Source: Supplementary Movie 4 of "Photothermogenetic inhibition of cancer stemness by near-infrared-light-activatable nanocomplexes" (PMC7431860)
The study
The authors make carbon nanohorn particles that turn near-infrared light into heat, coat them with PEG and an antibody against TRPV2 (a heat-sensitive ion channel), and test what they do to cultured cancer cells and mouse tumours under a 1064 nm laser.

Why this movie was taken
It is one of four matched live recordings of human U2OS osteosarcoma cells, with or without TRPV2 overexpression and with or without particles, all laser-irradiated. Here the cells stably overexpress mCherry-tagged TRPV2 and were kept with the antibody-coated particles (100 µg/ml) for 24 h. They were then loaded with the calcium indicator Fluo-8 (green, brighter when intracellular calcium rises) for about 30 min and given a 1 s laser pulse (0.7 W, about 97 mW per square mm) on a fluorescence microscope. Single view; only green is seen in the first and last frames, which show no mark for the irradiated spot, no clock and no scale bar. Frame interval and moment of the pulse within the file are not stated.

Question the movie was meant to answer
Does the calcium signal in these cells change around the laser pulse, and if so when and where?

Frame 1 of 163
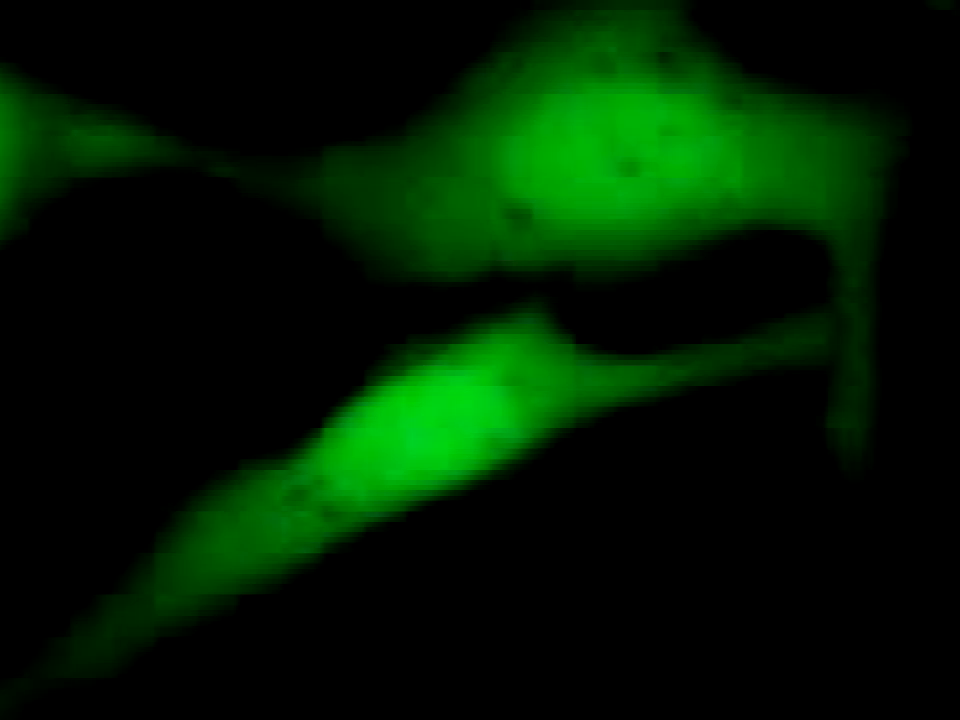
These U2OS cells hold their cytosolic calcium low, normally near 100 nM against roughly millimolar calcium outside, because pumps in the plasma membrane and ER keep removing it. That steep gradient means that opening even a few cation channels can raise calcium quickly. The overexpressed TRPV2 is such a channel, though its mCherry tag is not seen here. The experiment asks whether antibody-coated nanohorns, turning the laser pulse into heat close to the channel, can open it and let calcium in. Release from ER stores or heat-damaged membrane could also raise Fluo-8, so the matched recordings matter.

The cells look intact and probably unstimulated: two spread cells and part of a third keep long, tapering processes, and Fluo-8 fills them smoothly, with no local hotspot or wavefront. Both central cells are brightest over the presumed nucleus and dimmer in the thin processes. This probably reflects cell thickness and dye retained in the nucleus rather than higher calcium there. The lower cell's greater brightness may likewise be dye loading, since Fluo-8 is not ratiometric. Small dark spots beside the nuclei are compartments that exclude dye, probably vesicles; whether they hold nanohorns cannot be told. One frame cannot establish rest, so this is the provisional baseline.

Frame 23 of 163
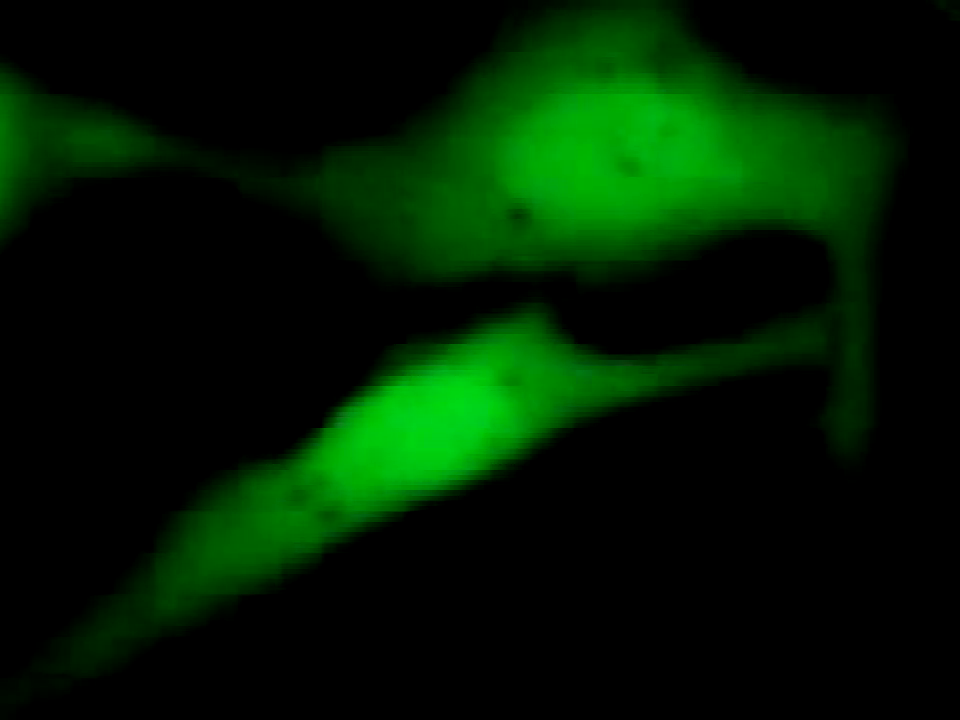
The cells hold their calcium steady over this interval: Fluo-8 stays at the same level in both central cells and in the visible part of the third, with no rise, wave or local flash beyond frame-to-frame flicker. Leak into the cytosol and removal by pumps are therefore probably in balance, which strengthens the first frame as a resting baseline. Overexpressed TRPV2 and a day with the particles are not producing visible calcium oscillations here, although a steady, modest elevation would be missed without calibration. The pulse has probably not come yet. In the matched recordings, all cells dim together by a few percent for about 24 frames, as expected if the laser warms the dye and weakens its fluorescence, and no such dip appears here.

The processes and cell outlines also hold, so the cells show no sign of rounding or dye loss. One correction: some dark spots in the upper cell lie over its presumed nucleus rather than beside it, so they could be nucleoli or vesicles above or below it.

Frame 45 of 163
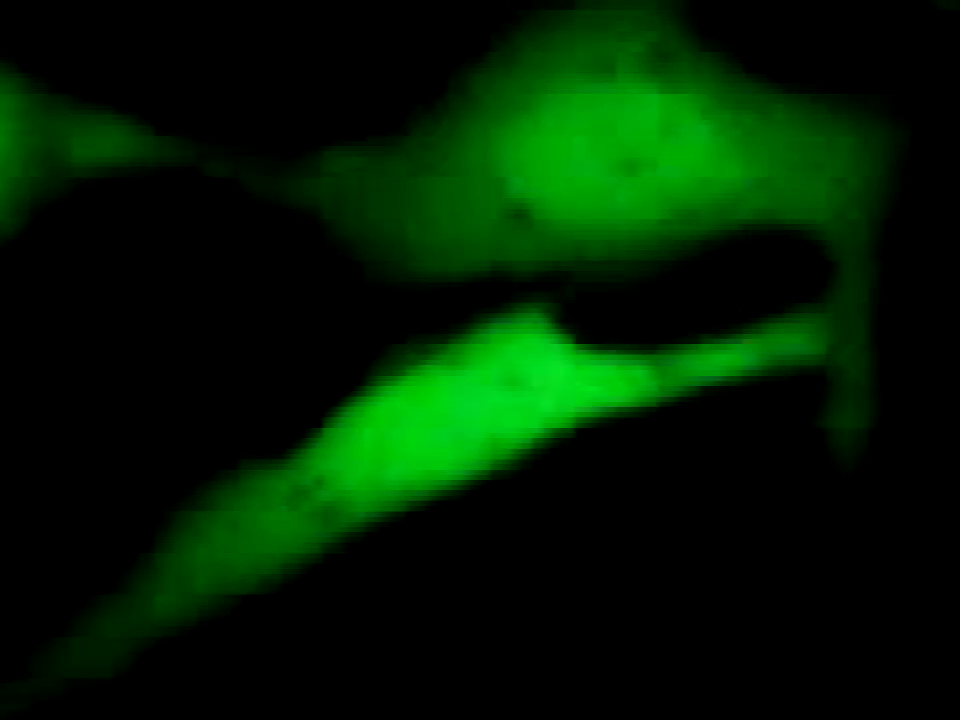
The lower cell starts a calcium rise in one place, its right-hand process, and the rise travels outward both ways. Fluo-8 is flat until a tiny spot appears near the base of this process at frame 38. By frame 41 calcium is high on both sides of that point, and by now it has reached the process tip and the near side of the cell body, while the opposite process stays close to baseline. The upper cell and the third cell show no rise, so the response is local even if the heating is broad.

The laser pulse probably begins here too. From frame 40 the upper cell dims abruptly by about 4% without moving or losing focus, and the third cell dims slightly, as expected when warming weakens the dye; fluo-4, a related dye, behaves this way (PMC9371657). The matched recordings show the same dip for about 24 frames, so if it marks the 1 s pulse, calcium has crossed to the process tip in roughly 0.2 s. A dim band persists at the starting point and may be the hottest place, beside heated nanohorns. TRPV2 opening there is the intended route, but rat TRPV2 needs more than 50 °C and human TRPV2 barely responds to heat alone (PMC11403965), so a small membrane lesion is a serious alternative. Heat can also release calcium from the ER in other cells (PMC9371657), and such release may relay the spread. The process keeps its outline, so there is no gross rupture.

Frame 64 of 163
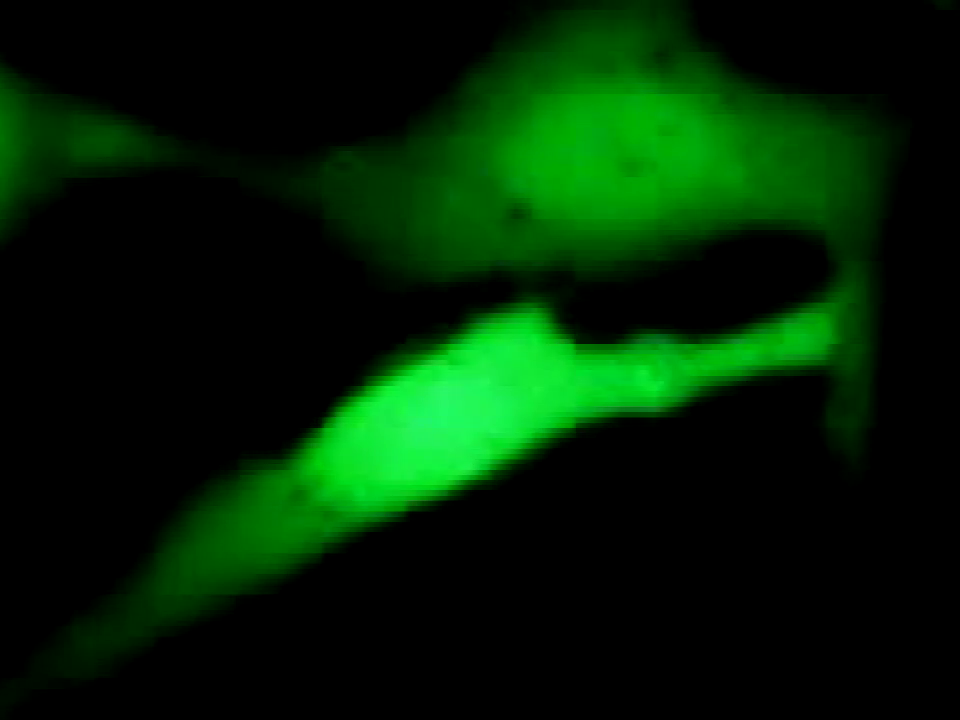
The lower cell's calcium rise now fills its body: Fluo-8 climbs progressively from the side nearest the starting point and by frame 55 is strongest over the presumed nucleus, where it keeps brightening more slowly. Calcium probably reaches the nucleoplasm through nuclear pores, although cell thickness and retained dye also favour this region. Calcium supply exceeds removal by pumps throughout, through sustained entry, store release or both. The far process changes little, so the signal weakens beyond the body. The upper cell stays about 4% dim without any calcium rise, then begins to brighten again at frame 64. This dip has lasted 24 frames, so the 1 s pulse probably ends now and the frames run at about 24 per second.

At the starting point, the process begins to bulge at about frame 58, late in the dip and well after calcium rose there. Local swelling or blebbing, perhaps from heat-damaged membrane or calcium-driven loosening of the actin cortex, would fit. At frame 64 the dim band here suddenly brightens and small bright spots stand out, in step with the upper cell's recovery. Cooling of a local hot spot therefore explains much of this jump better than a new burst of calcium. The swelling makes entry through a lesion more plausible alongside TRPV2, but dye is not visibly draining from the cell.

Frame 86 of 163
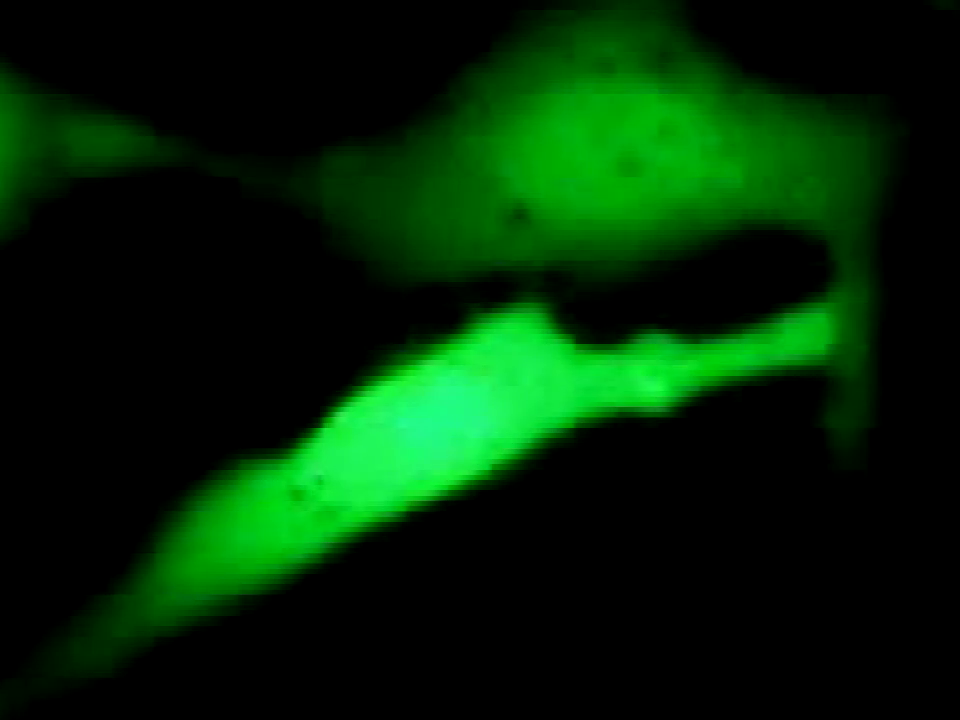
Calcium now moves past the lower cell's nucleus into its far process, so the earlier weakening there was a delay rather than a stop. The field-wide dimming ends within two or three frames of the start of this interval, so the dye has cooled, yet calcium goes on spreading for nearly a second. The spread therefore does not need continued heating. Over the same few frames, the starting point brightens by about 30% from its level during the dip against 4-5% in the upper cell, which supports a local hot spot there. Fluo-8 rises first beside the cell body, clearly from about frame 68, then progressively outward. By now the broad part of the process is clearly brighter, while the thin tip has gained little. This graded advance, with a front that broadens as it goes, fits diffusion of buffered calcium from a sustained source better than a self-renewing wave, weakening the earlier case for an ER relay, although some store release could still contribute. The side of the body nearest the start levels off by about frame 76, while the far side still brightens. Pumps do not visibly reverse the rise, though near-saturated signal may hide further change over the nucleus.

The starting point stays swollen, and its small rings give way to a compact bright spot with a rounded bulge on the opposite edge, probably a bleb. The cell still retains dye, so any lesion is limited or resealed. The neighbours return to baseline without rising, giving no sign of calcium passing between cells.

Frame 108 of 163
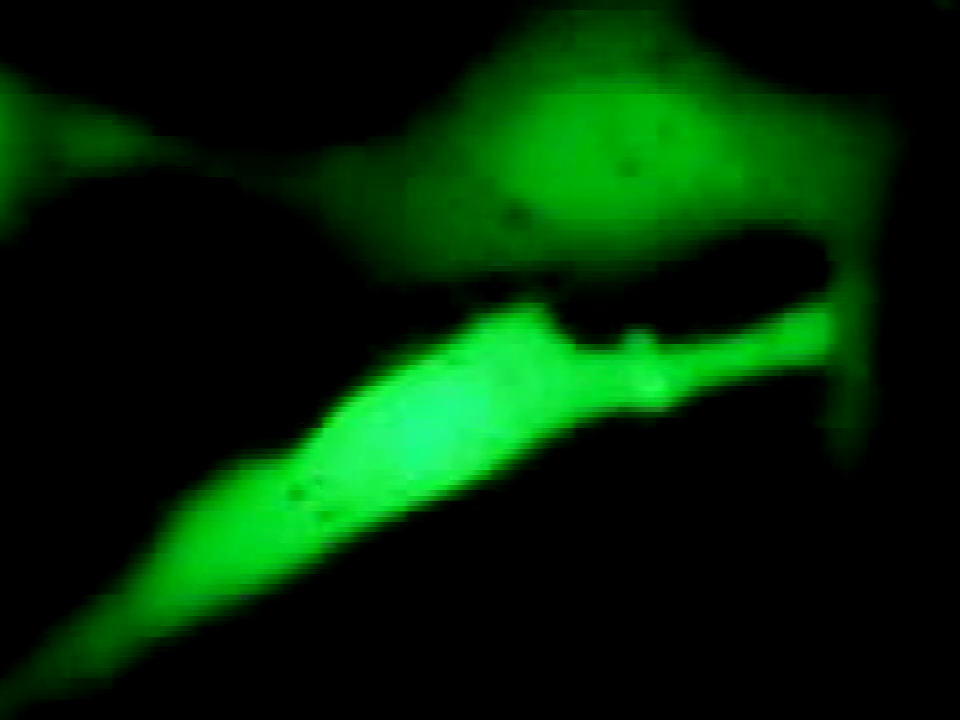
The lower cell keeps spreading calcium into its far process: Fluo-8 rises steadily through the broad part and then along the thin tip, which was near baseline at frame 86 and is now clearly brighter. No sharp front forms, and the gradient simply flattens as the signal moves outward. This further supports diffusion slowed by calcium-binding proteins and the dye itself, although weak store release along the way would look similar. The cell body stays high, so pumps and mitochondria have not restored low calcium. Continued entry or slow clearance could each explain this, and a near-saturated signal cannot separate them.

At the starting point, the cell remodels the swelling: the broad bulge on the upper edge narrows into a small knob by about frame 104, while the compact bright spot opposite persists. Partial retraction as cortical actin reassembles is one possibility; membrane repair by budding is another, but no shedding is visible. The lower cell still retains dye, and its neighbours show no calcium rise, so the response remains confined to one cell.

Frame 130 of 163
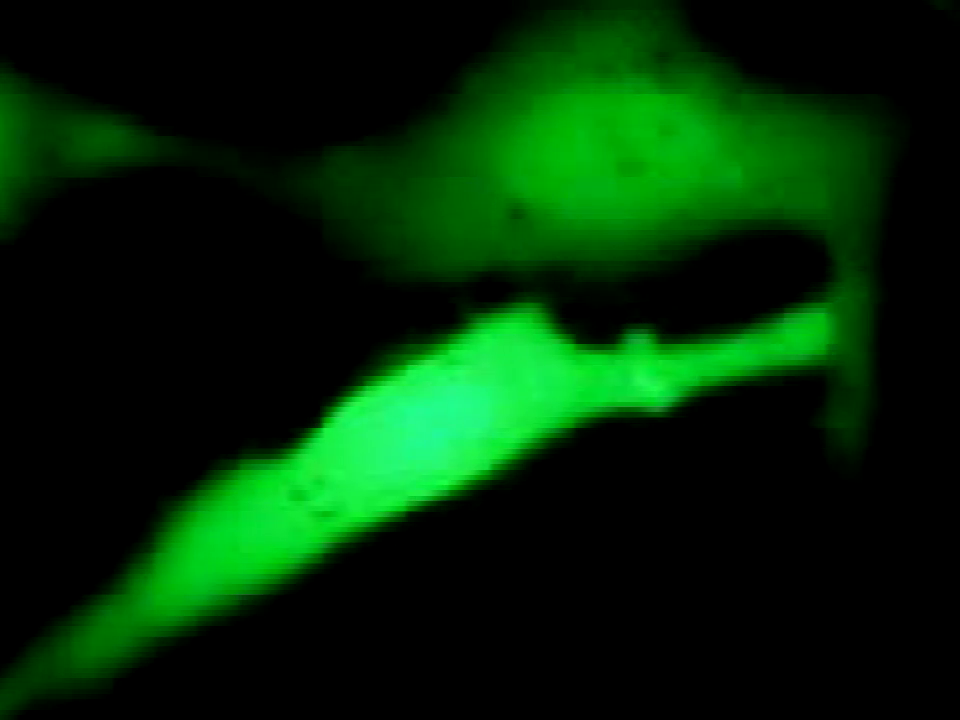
The lower cell is approaching an even, high calcium level: Fluo-8 still creeps up through the far process and its thin tip, but more slowly than before, while the body and the near process hold a plateau. The shrinking gradient is what diffusion toward equilibrium would produce. The body feeds the process without visibly dimming, so continued entry or store release may be replacing what leaves, although near-saturated dye could hide a modest fall. Pumps have still not begun a visible recovery anywhere in this cell. In other cells, prolonged calcium elevation can overload mitochondria and activate calpains, but this cell shows no rounding or dye loss here.

At the starting point, the small knob and the compact bright spot opposite it persist with little change, so the earlier remodelling has largely stalled. The dark, dye-excluding vesicles beside the nucleus also remain. The neighbours stay at baseline, so the response is still confined to one cell.

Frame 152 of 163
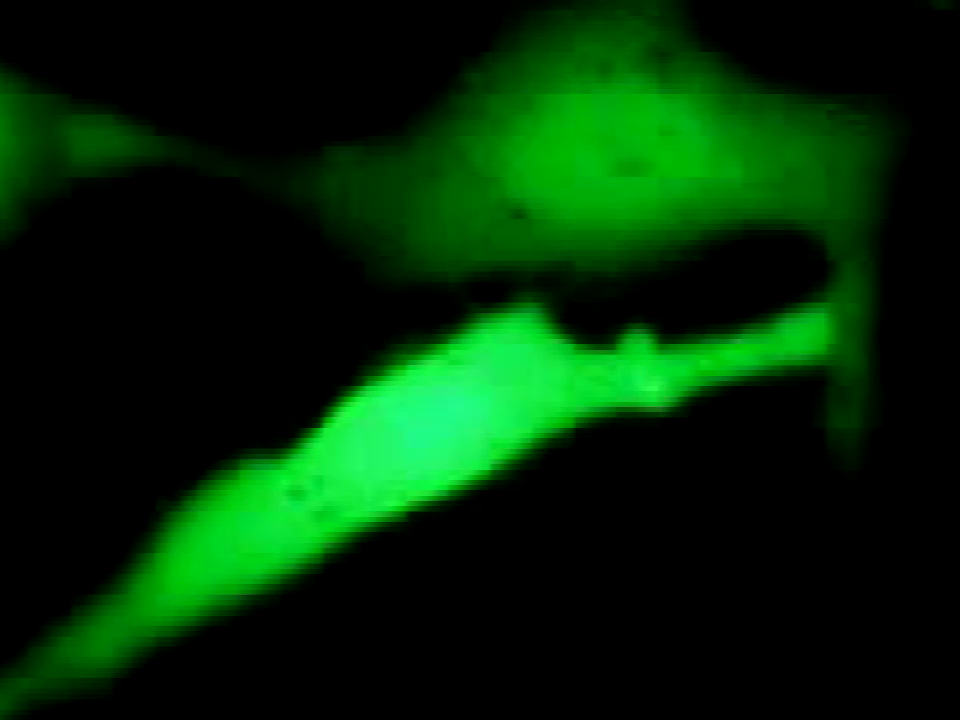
The lower cell has settled into a sustained high-calcium state: Fluo-8 holds steady in its body and near process, and any further gain in the far process is small. The thin far tip stays dimmer than the body even though the spread has nearly stopped, so much of that difference probably reflects thickness rather than a calcium gradient. The dip that marks the laser pulse ended nearly 90 frames ago, about 3.6 s if it lasted 1 s, and the dye recovered from it within a few frames. Heat itself is therefore not holding calcium up. Persistent entry through TRPV2 or an incompletely sealed lesion, store-operated entry, or impaired pumping could do so, and near-saturated dye could hide an early decline.

The knob and bright spot at the starting point persist, and the cell keeps its dye and shape, so the membrane has not failed grossly. The upper cell drifts up by only a few percent and the visible body of the third does not rise, with no wave or onset in either, so there is no sign of delayed spread.

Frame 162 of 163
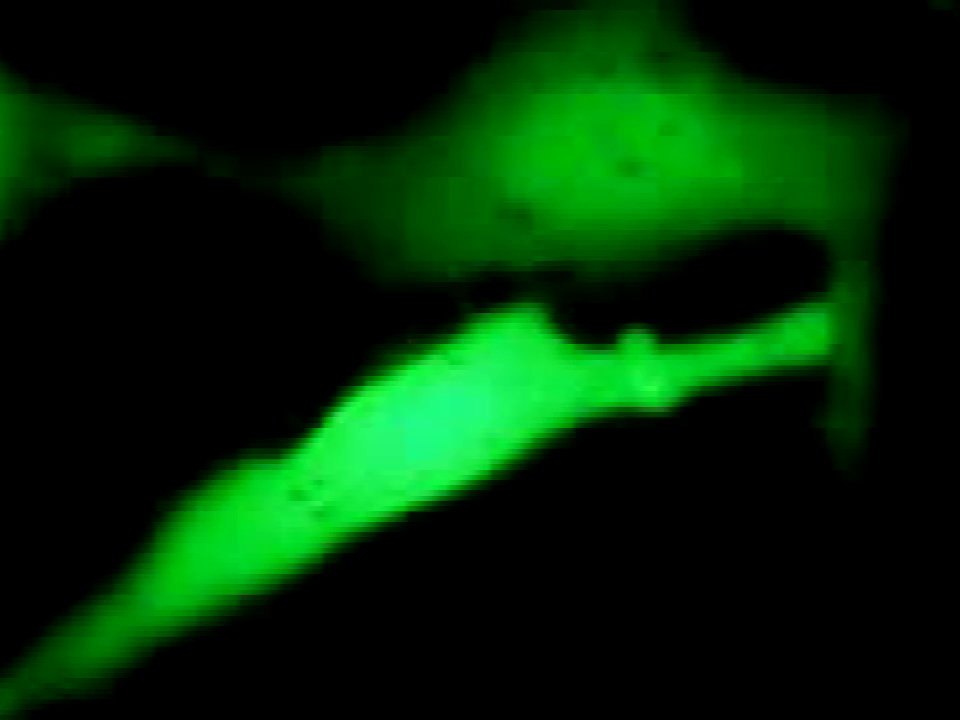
The lower cell ends the recording still holding high calcium. Fluo-8 stays level from the near process through the body to the far tip, with changes no larger than flicker, so pumps and mitochondria have not visibly restored the resting state. If the field-wide dip marks the 1 s pulse, only about 4 s have passed since it ended, so this may be either a lasting failure to recover or simply too short a recording. The knob and bright spot persist at the starting point, and the cell keeps its dye and shape, so eventual death or survival remains open.

The upper cell shows no onset or travelling rise even where its process meets or overlaps the responding one, so neither direct coupling nor a released messenger has visibly recruited it. Its process gains a little signal just beyond the crossing, which light spilled from the brighter cell could explain.

For the movie's question, calcium rises at one site as the presumed pulse begins, at frames 38 to 40, and fills one cell. The matched recordings lacking the particles, the TRPV2 overexpression or both show the dimming but no calcium rise, which supports a need for the combination, though each shows only a few cells. The local hot spot fits particle heating that opens TRPV2, but the swelling there keeps membrane injury equally open.

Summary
U2OS cells keep cytosolic calcium low by pumping it out and into the ER, so opening a few membrane channels can raise it quickly. Through frame 37, all three cells held nearly steady Fluo-8 signals. At frame 38, the lower cell began a calcium rise at a small site near the base of its right-hand process. From frame 40 to 63 the upper cell dimmed abruptly by about 4%, probably because the 1 s laser pulse warmed the dye; this sets roughly 24 frames per second. By frame 45 calcium had reached that process's tip and the near side of the body, and by frame 55 the signal was strongest over the presumed nucleus. The starting site swelled from about frame 58, late in the presumed pulse. Calcium moved on into the far process from about frame 68, after the dimming had ended, and reached its tip by frame 108. The graded, broadening spread suggests buffered diffusion from a sustained source, although store release may contribute. The swelling narrowed to a persistent knob. From about frame 130 calcium plateaued without visible recovery through frame 162, so supply probably kept balancing or exceeding removal. The other two cells showed no calcium rise.

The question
Yes, with one inference. Calcium clearly rises in one cell, beginning at one point in its process at frames 38 to 40, spreading past the body by frame 86, and staying high about 4 s later. The movie does not label the pulse, but the abrupt dimming from frame 40 to 63 lasts about 24 frames, like the dips in the three matched recordings, so it probably marks the 1 s pulse. The rise then begins at its onset and outlasts it. At the end of the dip the starting point brightens by about 30%, against 4-5% in the upper cell, so this place was probably much hotter. The matched recordings lacking particles, TRPV2 overexpression or both dim but show no calcium rise. This supports a need for both, but only a few cells are seen in each and only one of three responds here. Nothing here separates TRPV2 opening from membrane injury or store release. Rat TRPV2 opens above 50 °C and human TRPV2 barely responds to heat alone (PMC11403965); the species of the construct is not stated here.

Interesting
1. The starting site swells late in the presumed pulse, well after calcium rises there, and keeps a knob. This could be a bleb after local heat injury, or calcium-driven loosening of the cortex. The swelling is clear; its cause is uncertain. Adding propidium iodide or FM dye during the pulse, with an actin or annexin reporter, would test for a lesion and repair.

2. Calcium stays high for seconds after the heat has gone. Persistent entry, impaired pumps or near-saturated dye could explain this. I am confident there is no visible recovery, but unsure of the mechanism. Longer recording with a lower-affinity or ratiometric indicator, chelating external calcium after the plateau, and a TRPV2 blocker would help.

3. The upper cell shows no calcium onset although its process meets or overlaps the responding one, and although its dye was probably warmed too. This suggests that mild warming was not enough and that coupling or a released messenger is weak, with moderate confidence because contact is unproven. Mapping local temperature and particle position, dye transfer and added ATP would test heating, coupling and the neighbour's ability to respond.

